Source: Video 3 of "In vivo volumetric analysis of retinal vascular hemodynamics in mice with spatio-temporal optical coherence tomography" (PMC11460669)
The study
The authors build a fast, label-free optical coherence tomography system (STOC-T, about 113 volumes per second) and use it to image the retina and choroid of living, isoflurane-anaesthetised mice, to follow blood-vessel pulsation and tissue motion.

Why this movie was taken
It puts two measurements from one recording of an albino mouse retina side by side. No dye or stimulus is used. Left: en face STOC-T amplitude of the nerve fiber layer (grey, linear arbitrary units). Right, partly covering the left panel: the same amplitude with its mean over time subtracted (grey), overlaid with a colour map of displacement between the nerve fiber layer and Bruch's membrane, calculated from phase (red positive, blue negative, scale -400 to 400 nm; ΔOPL here probably means optical path length). Low-amplitude regions and out-of-range phase values are removed from the map. The recording is probably the roughly 2 s stretch chosen between breaths. Volumes are about 8.9 ms apart; the clock is printed. Scale bar 50 µm.

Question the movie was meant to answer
How do the amplitude signal and the tissue displacement change over time, and where in the field?

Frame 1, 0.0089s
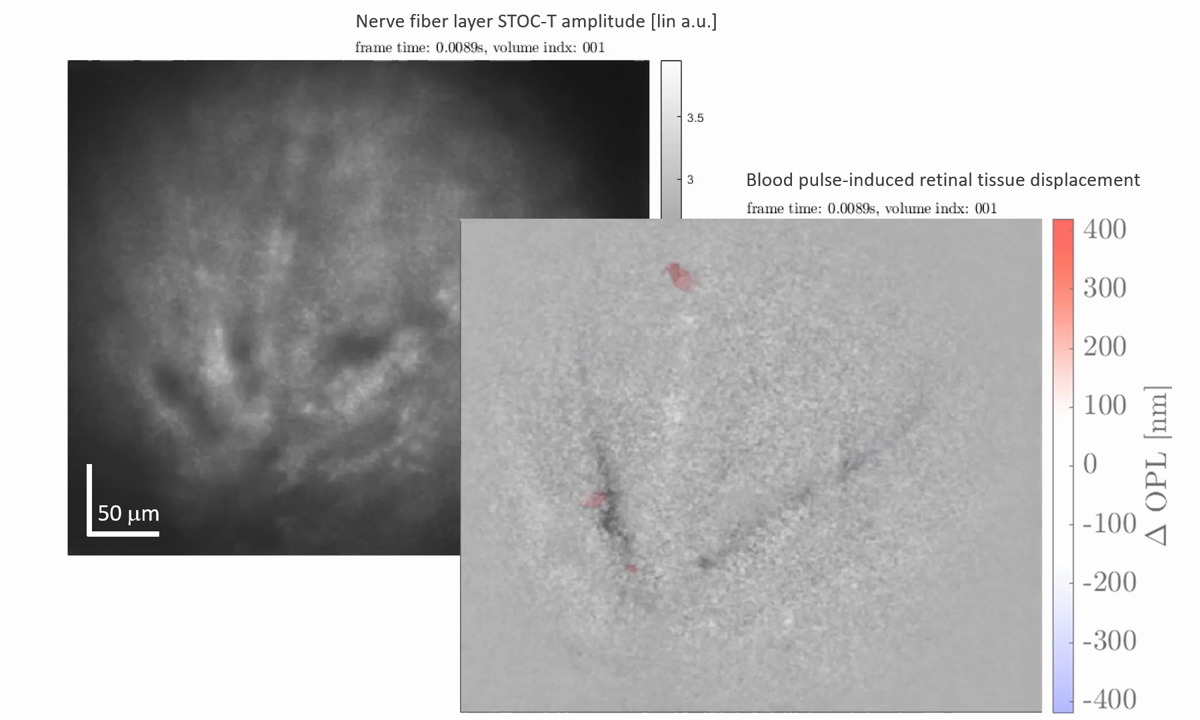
The mouse inner retina carries ganglion-cell axons in its nerve fiber layer, alongside large arteries and veins that radiate from the optic nerve head. Beneath the photoreceptors and pigment epithelium, Bruch's membrane borders the choroid. Each heartbeat sends a pressure wave that distends arteries, speeds red cells and strains nearby tissue; under isoflurane, mouse hearts typically beat several times a second, so volumes every 8.9 ms should sample each beat more than ten times. The experiment asks when and where scattering amplitude changes, and how far the nerve fiber layer shifts optically relative to Bruch's membrane.

At this instant two tracks, converging probably toward the optic nerve head, return less signal than their own time average, while a fainter strip between them is slightly above its average. In the raw amplitude the left track lies on a bright strip beside dark bands, and the other runs along the edge of a dark band, so each could be a vessel, its wall or an axon bundle next to it. Faster or reoriented red cells, or a small shift of the structure through the imaged depth, could each cause such a deficit. Displacement is clearly positive only in small patches: two beside the left track and one near the far end of the middle strip. The far end of the other track is faintly negative. Untinted tissue may be near zero or excluded, so it cannot be called still. One volume cannot fix the cardiac phase or separate artery from vein.

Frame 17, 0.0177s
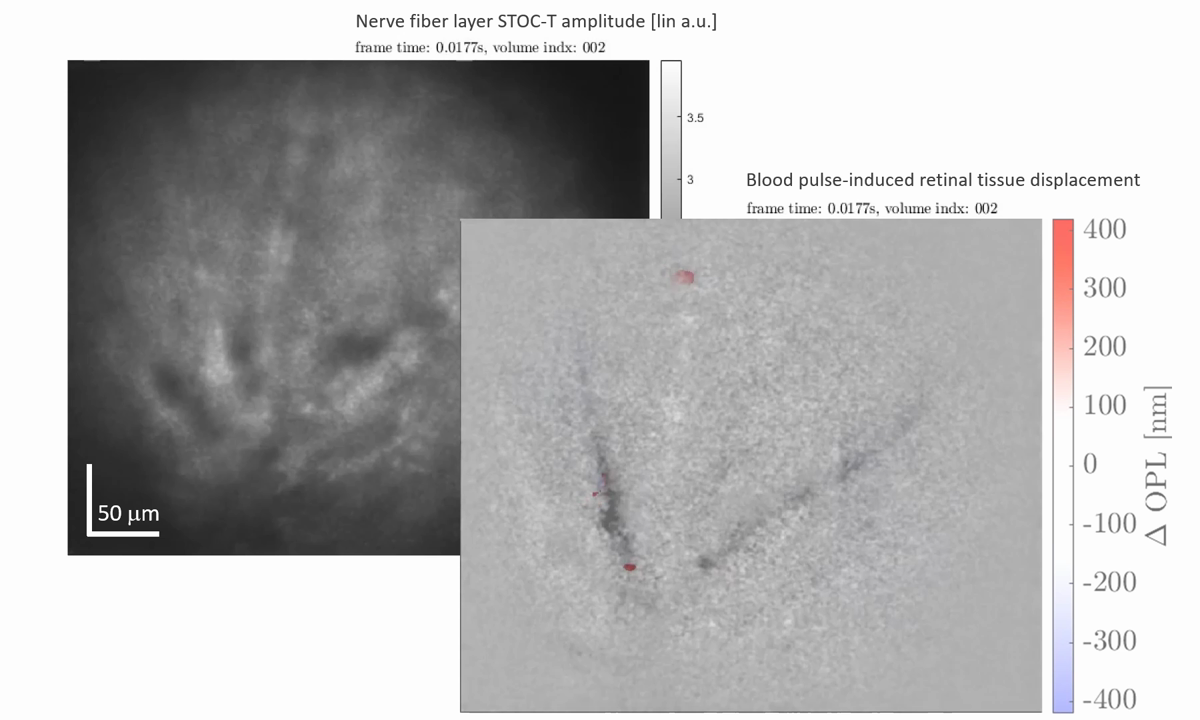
The retina between nerve fiber layer and Bruch's membrane may be starting a gentle, broad displacement, while scattering along both tracks is still falling: their deficit deepens by roughly a quarter over these 9 ms. The middle strip stays slightly above its average. Whatever lowers the track signal therefore outlasts one volume and changes smoothly, as expected if it follows the heartbeat rather than the passage of single red cells. A faint negative displacement now tints tissue around the outer part of the left track and near the far end of the other. If it grows smoothly over the next volumes, it probably reflects pulse-driven strain; at this strength it could still be phase drift.

The positive patches behave differently: the one beside the left track breaks into specks, the one beyond the middle strip shrinks, and the one at the track's converging end becomes compact and stronger. Such abrupt, isolated changes suggest phase errors, perhaps from moving blood, more than tissue shifting by hundreds of nanometres.

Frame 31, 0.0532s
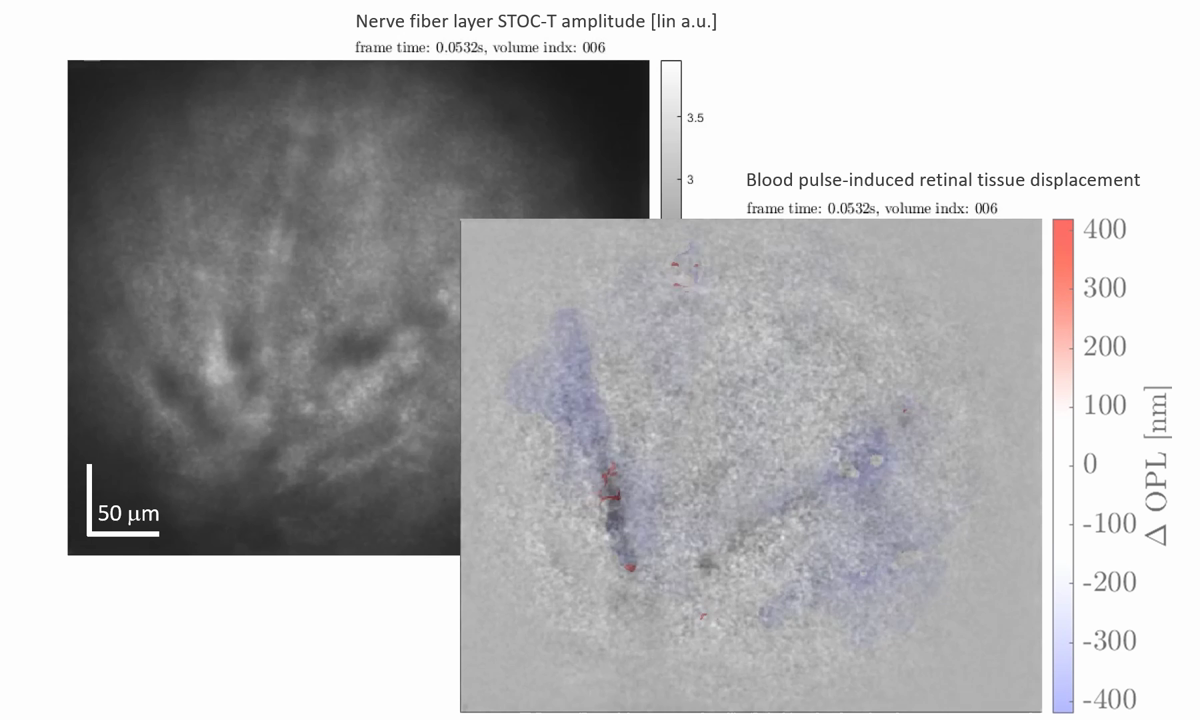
The retina is straining smoothly over a wide area near the tracks, probably as part of a pulse cycle, although this slow shift could belong either to vessel filling or to run-off between beats. The faint negative displacement has deepened and spread through the intervening volumes. It grows together along the outer left track, on that track's inner flank and in a broad patch beside the other track, and is strongest at the outer left. That steady 36 ms build-up, with its uneven spread, argues against uniform phase drift. Since tissue well away from the tracks is involved, moving blood alone is unlikely to explain it; choroidal filling could contribute by shifting Bruch's membrane. The sign cannot be read as thinning without the phase convention.

Scattering along the tracks was lowest near 0.027 s, before most of this displacement, and is only beginning to recover. The small positive specks still line the left track, and untinted holes open within the strongly negative area of the other; both may mark unreliable phase or values beyond the map's limits.

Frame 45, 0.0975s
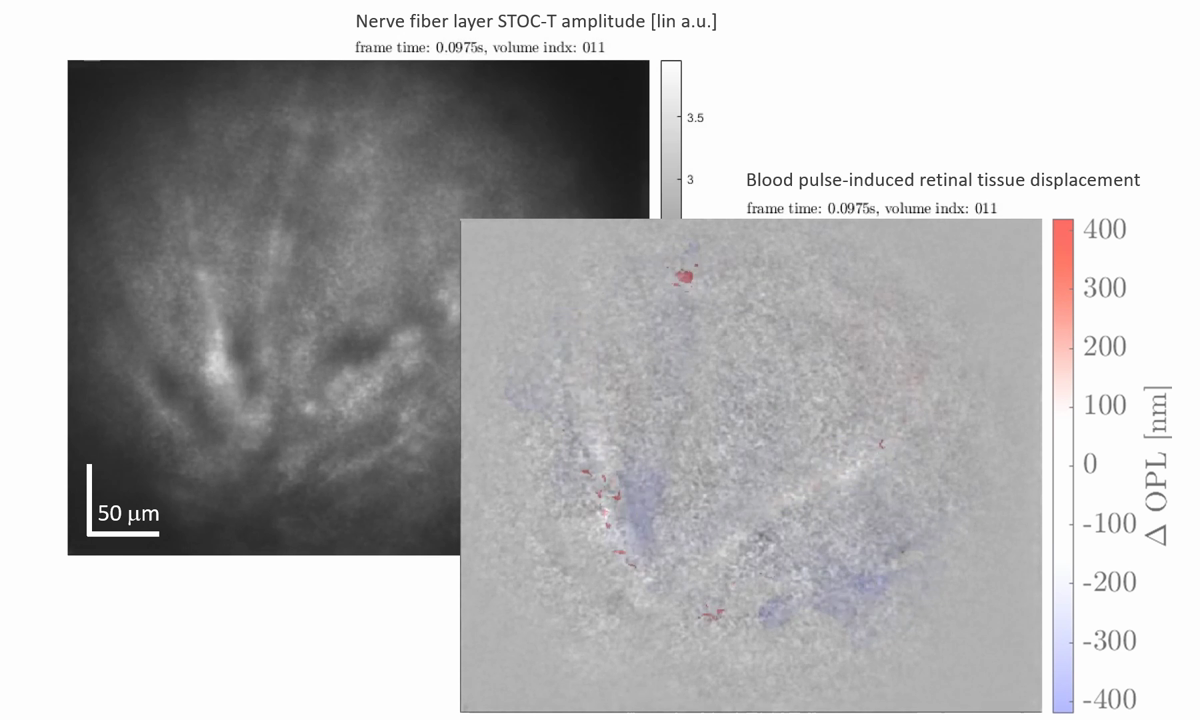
The retina's negative displacement is now reversing, as expected if a pulse cycle is passing. The shift deepened and spread until about 0.080 s, when it covered about a sixth of the panel, then shrank to a fifth of that area within 18 ms, much faster than it built. The untinted holes widened as it deepened and closed as it weakened, so they probably mark values beyond the map's limit, not still tissue.

The reversal is staggered: the outer part of the left track and most of the other track clear first, while the inner flank of the left track and a patch beside the other lag. Local tissue mechanics or vascular filling could cause this delay.

Scattering reverses too and earlier: both tracks had been brightening since before the displacement was deepest and are now clearly above their average. Since the left track coincides with a bright strip in the raw amplitude, its brightening could come from flow-dependent blood signal, or from a vessel wall or axon bundle moving relative to the imaged depth. A repeat would be needed to tie this to the heartbeat.

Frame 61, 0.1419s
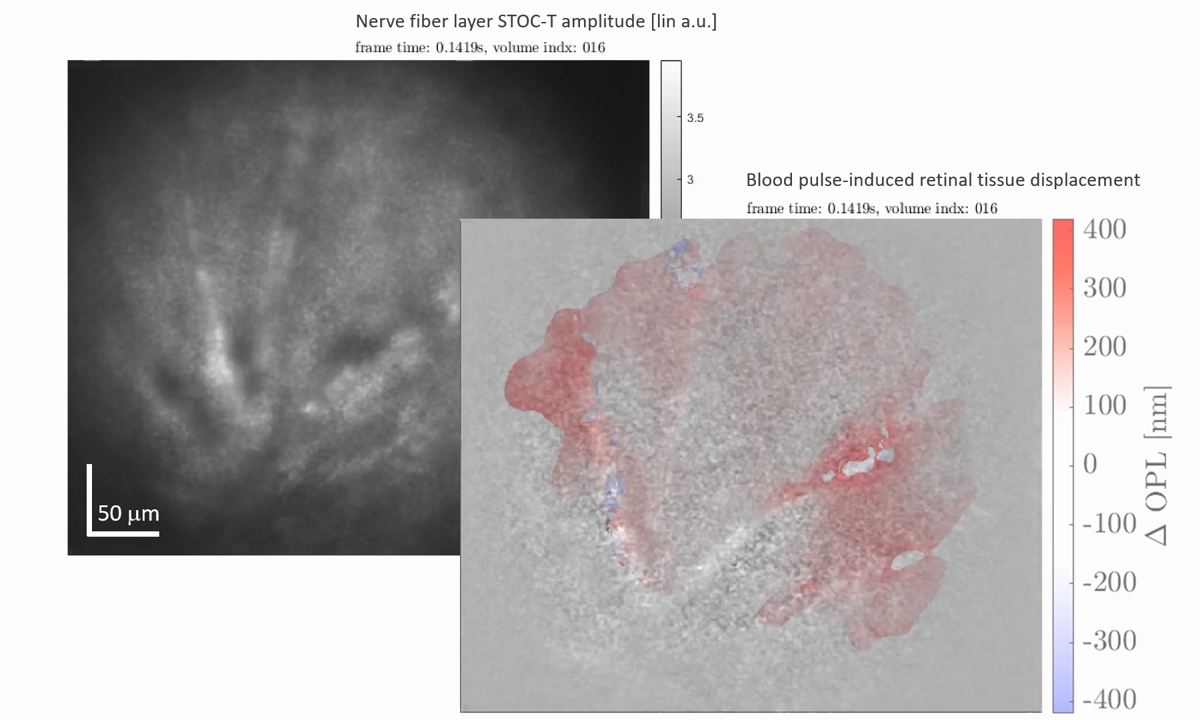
The retina has swung through zero into strong positive displacement, so the loss of the negative shift was the middle of a larger, probably pulse-driven oscillation. Displacement was near zero at about 0.106 s, rose steeply by 0.124 s and was strongest along the outer left track near 0.133 s; over the whole field it is now at its peak. This swing is faster than the earlier negative drift, so it fits arterial filling, with the negative phase as run-off, though the sign convention remains unknown.

The inner flank of the left track and the tissue beside the other again lag, as they did while the negative shift cleared. A repeated lag suggests regional mechanics or vascular filling rather than noise. Both tracks were brightest near 0.124 s, about 15 ms before displacement peaked, so scattering leads again. Specks along the left track and beyond the middle strip now oppose their positive surroundings, having been positive amid negative tissue; phase wrapping is likely, but opposing local motion is possible.

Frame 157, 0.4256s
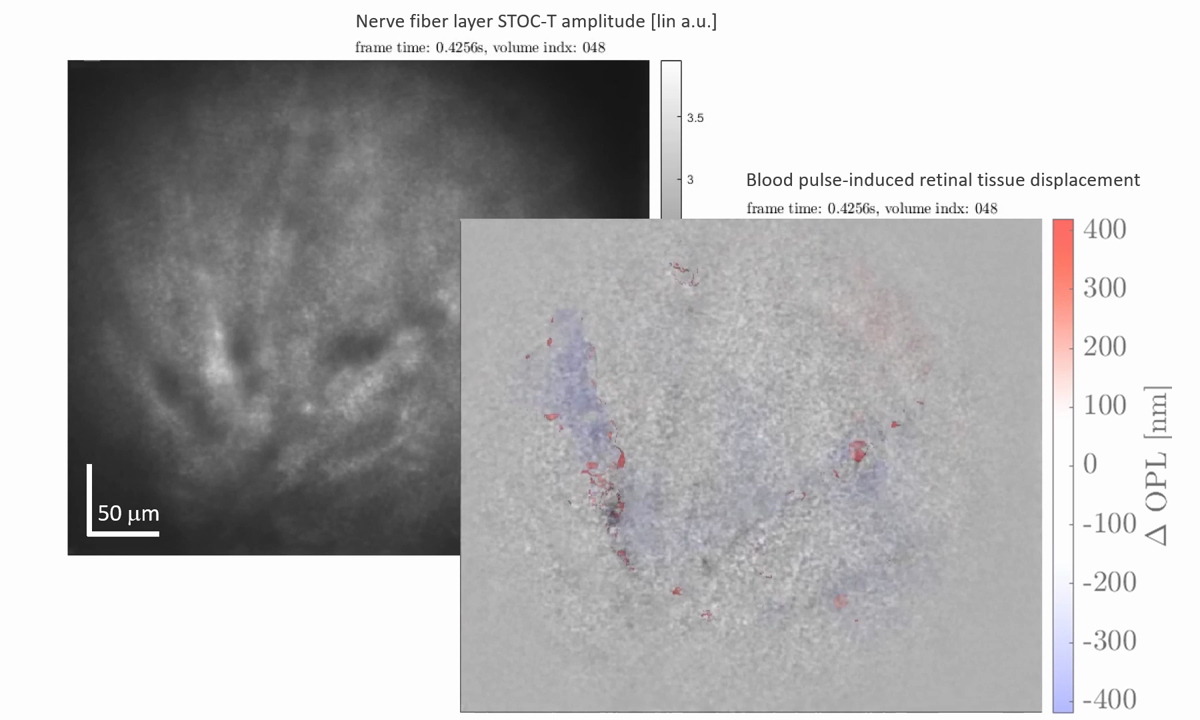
The retina has repeated the whole oscillation, which supports reading it as a beat-by-beat, largely elastic response to the pulse. Displacement climbed from near zero at about 0.275 s to a positive peak near 0.328 s, faded to near zero by about 0.39 s, and is now weakly negative along the same tracks. Its positive peaks, near 0.142 and 0.328 s, lie about 0.18 s apart, near 330 per minute. That is slower than the 430-540 per minute usually reported for mice under isoflurane (PMC11004241, PMC13104790), but still reasonable for a heartbeat; no ECG confirms it.

The second beat is not an exact copy: the positive area grew from under a quarter to over a third of the panel, and each negative phase has been shallower than the last, so a slow positive shift rides on the pulse.

Scattering again leads, by about 13 ms at the peaks and 30-35 ms at the troughs, roughly a tenth to a fifth of a cycle. Flow or wall position probably changes before the surrounding tissue follows. The left track's inner flank peaked late again, so the delay is reproducible. Holes at the positive peak and opposite-sign specks also recur, favouring phase limits or wrapping over independent motion. The underlying anatomy shows no lasting change.

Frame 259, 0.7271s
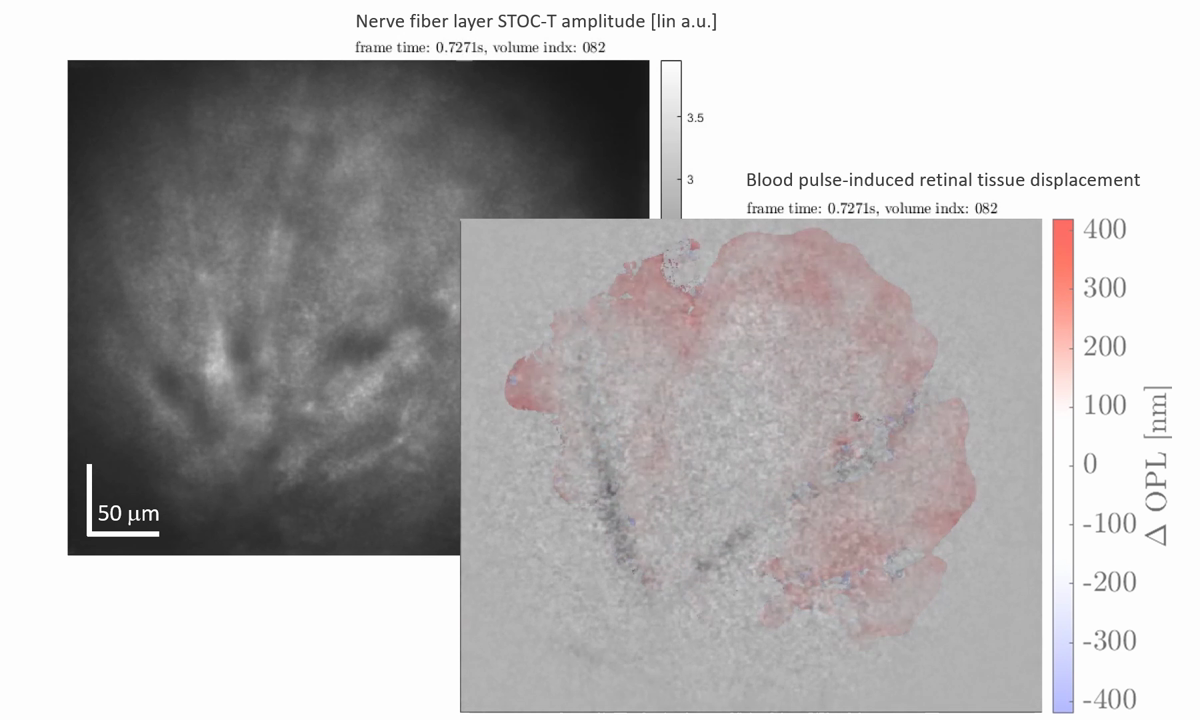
The retina keeps cycling, with the pulse phase preserved but the displacement baseline shifted upward. Two more positive peaks arrive near 0.505 and 0.683 s, on time for the roughly 0.18 s beat, and the second is the largest so far, covering over a third of the panel. Much of the outer left and the tissue beside the other track loses its tint near these peaks, probably because it passes the map's limit. The latest beat climbs steeply from about zero in 45 ms, stays high, and falls less steeply, fitting rapid vascular filling and slower elastic recoil.

The tracks are dark now, as at the corresponding phase near 0.018 s, yet the surrounding tissue is broadly positive instead of slightly negative. Near 0.60 s, the outer tissue was also far less negative than in the first beat. A slow change in choroidal volume, breathing-related motion or phase drift could add this offset, so zero is not a fixed resting state.

Scattering keeps its lead, near 15-20 ms at these peaks and 25-30 ms at the troughs. The left track's inner flank again peaks late, by less than one volume, which still favours local mechanics or filling. The amplitude anatomy is unchanged.

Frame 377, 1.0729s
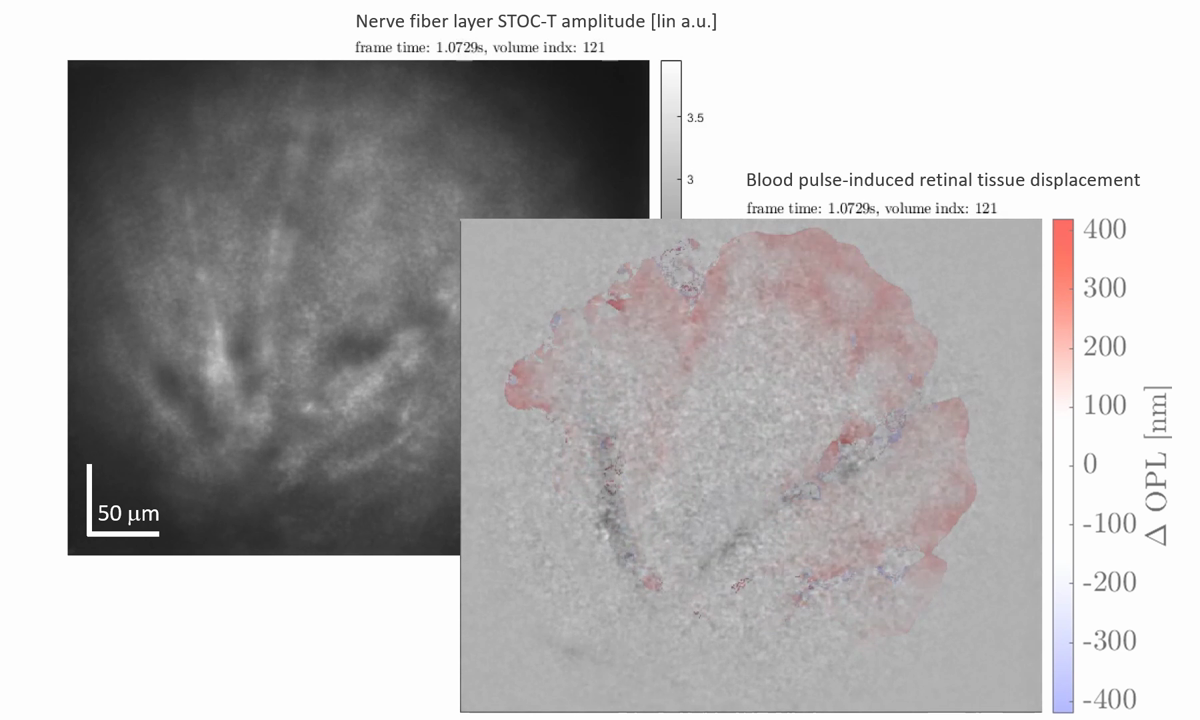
The retina completes about two more beats and returns to nearly the same state, as expected of an elastic tissue driven by the pulse: the tracks are again below their average and displacement is weakly positive, with anatomy unchanged. The peaks, near 0.851 and 1.020 s, keep a period of 0.17-0.18 s but are each lower than the one before, so the slow positive shift is receding.

Baseline displacement differs by region. In the last trough, near 0.96 s, tissue inside the V of the two tracks was about as negative as in the first beat, while the outer field was far less negative and part of it stayed positive. A uniform drift alone cannot explain this; uneven choroidal filling, slow tilt or phase error could.

Displacement rises first in the outer field, by 0.984 s, while the V's interior is still slightly negative. Part of that delay reflects the V's lower starting level, but the left track's inner flank also peaks about 7 ms later, as in earlier beats. Local filling or tissue compliance could cause this. Wave travel is not excluded, because published retinal wave speeds in people run from below 1 to 620 mm/s (PMC10284541), and the slower ones would take longer than this to cross the field.

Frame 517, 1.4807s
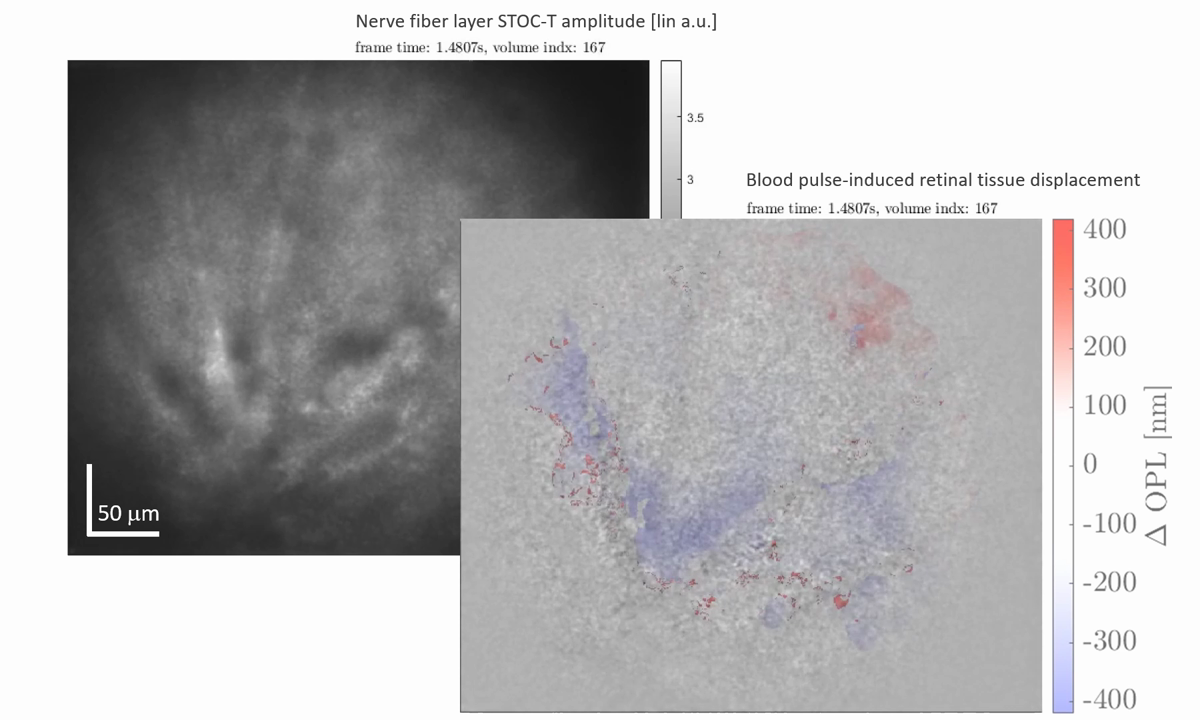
The retina is at the trough of another pulse cycle, in nearly the same state as one beat earlier, near 1.303 s. This supports a repeating elastic response with a period of about 0.18 s; the anatomy is unchanged.

The trough is deeper than near 0.96 s, with negative displacement inside the apex of the V and along the outer left track. The slow offset has therefore partly reversed, as fluctuating choroidal volume or tissue position could do, though phase error remains possible. An outer patch stays positive even now, while the V's apex only rises to about zero at the peak, so the regions differ in baseline and perhaps in compliance.

Tissue rises within about 60 ms and relaxes over roughly 100 ms. The tracks are darkest near 1.44-1.45 s, before this trough, so scattering leads more during relaxation than at the peak. Flow or vessel-wall position probably changes before the surrounding tissue finishes recoiling.

